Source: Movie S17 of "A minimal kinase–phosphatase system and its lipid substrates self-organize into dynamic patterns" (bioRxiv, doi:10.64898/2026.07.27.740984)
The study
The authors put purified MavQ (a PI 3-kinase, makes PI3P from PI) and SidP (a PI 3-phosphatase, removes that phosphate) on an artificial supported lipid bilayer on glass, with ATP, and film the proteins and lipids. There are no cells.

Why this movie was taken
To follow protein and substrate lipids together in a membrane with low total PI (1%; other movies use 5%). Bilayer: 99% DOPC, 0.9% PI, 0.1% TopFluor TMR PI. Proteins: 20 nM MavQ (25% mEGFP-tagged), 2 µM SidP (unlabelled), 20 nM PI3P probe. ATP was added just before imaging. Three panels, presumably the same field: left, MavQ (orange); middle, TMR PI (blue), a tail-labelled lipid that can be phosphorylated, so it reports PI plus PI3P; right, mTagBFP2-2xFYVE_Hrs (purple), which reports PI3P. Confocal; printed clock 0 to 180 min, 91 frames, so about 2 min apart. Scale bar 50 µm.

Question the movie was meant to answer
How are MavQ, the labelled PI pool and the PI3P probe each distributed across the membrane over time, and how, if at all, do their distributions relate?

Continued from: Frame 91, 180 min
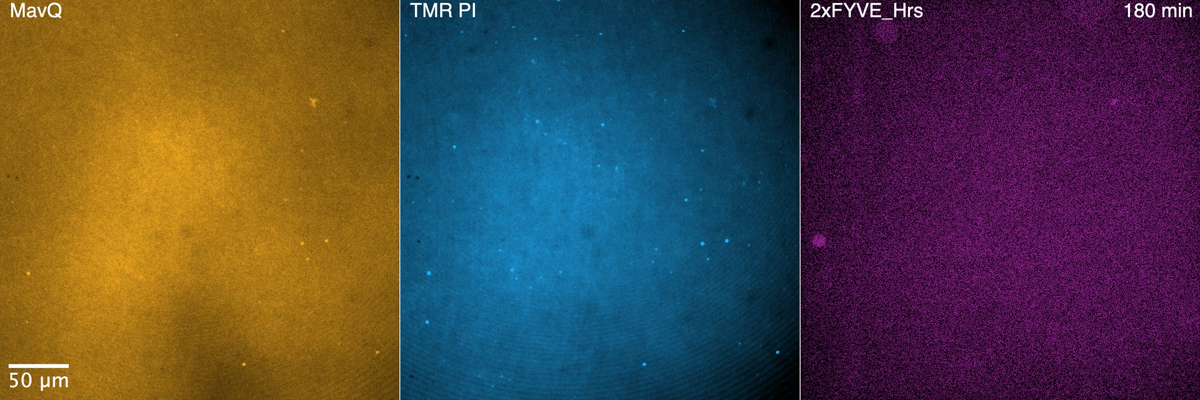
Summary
MavQ converts PI to PI3P and SidP reverses this. MavQ's feedback through its own product, known from earlier work, probably drives the pattern, with delayed removal resetting it. At 0 min MavQ was sparse and nearly even. By 8-12 min it formed patches that spread as waves, leaving sharply bounded, cleared membrane that became excitable again within minutes. Between 24 and 50 min, arcs travelled at roughly 4-9 µm/min, broke, fused, or extinguished each other without touching. From about 62 min two large domains stayed filled while their margins cycled about every 8 min. By 122 min the domains were linking, and by 146 min a connected MavQ-rich sheet was broken by recurring pockets. Oscillation stopped over most of the field around 154-164 min. A last pocket travelled in from one edge and faded by about 172 min. At 180 min MavQ covered the whole membrane and was still rising slowly, with a shallow, dimmer remnant near one edge. Weakening SidP would explain this end state, but SidP was not visible.

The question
The movie answers it: all three are patterned together, to different degrees. MavQ is strongest: bands and patches at 32 and 50 min, a partly connected network at 122 min, near-uniform coverage at 180 min. FYVE follows MavQ from about 10 min, 25-30% above nearby membrane between 24 and 74 min. PI3P is thus concentrated with MavQ. That contrast shrinks to about 10% by 146 min as probe signal rises everywhere, yet the last pocket at 164-170 min is still lower in FYVE. TMR PI looks almost flat by eye, but compared with its own pre-wave image it is unchanged under the first broad fronts at 10 min, then about 5-9% brighter beneath bands, arcs and patches from 16 to 50 min and 11-12% beneath the domains near 74 min, falling to about 5% at the end. Its brightening moves with the waves and later with the cycling margins and pockets. Labelled PI/PI3P therefore gathers with MavQ, which conversion alone cannot do. In companion movies, TMR PC at low PI, and TMR PI at 5% PI, are instead about 2% dimmer beneath MavQ. Optical bleed-through is therefore unlikely, and the gathering is specific to the substrate lipid when it is scarce. Binding by MavQ, SidP or the probe could hold it; TMR PI cannot tell which, nor separate PI from PI3P.

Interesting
First, approaching waves stalled before touching (28-32 min), yet others fused (44-50 min). Inhibition may reach ahead of a front through PI competition or refractory membrane; the labelled pool shows no deep trough ahead of fronts. I am confident of the behaviour, not the cause. Varying total PI, or starting two waves at controlled spacing and delay, could separate these.

Second, long-lived cores stayed filled while their margins cycled (62-122 min), and labelled lipid was most enriched in this period. Gathered substrate might let kinase outpace SidP there. The persistence and enrichment are clear; the causal link is a guess. In a companion movie labelled SidP travels within the MavQ waves, so cores may hold both enzymes. FRAP of MavQ, SidP and lipid in cores and margins would test whether they exchange.

Third, oscillation ended with MavQ bound, not released, after pockets filled diffusely. SidP may fail before the kinase does, though nonspecific MavQ binding is possible. I am fairly sure of the end state, unsure why. Adding fresh SidP late should reopen pockets if SidP failed; a kinase inhibitor should leave only nonspecifically bound MavQ if SidP is still active, and labelled SidP would show whether it remains bound.

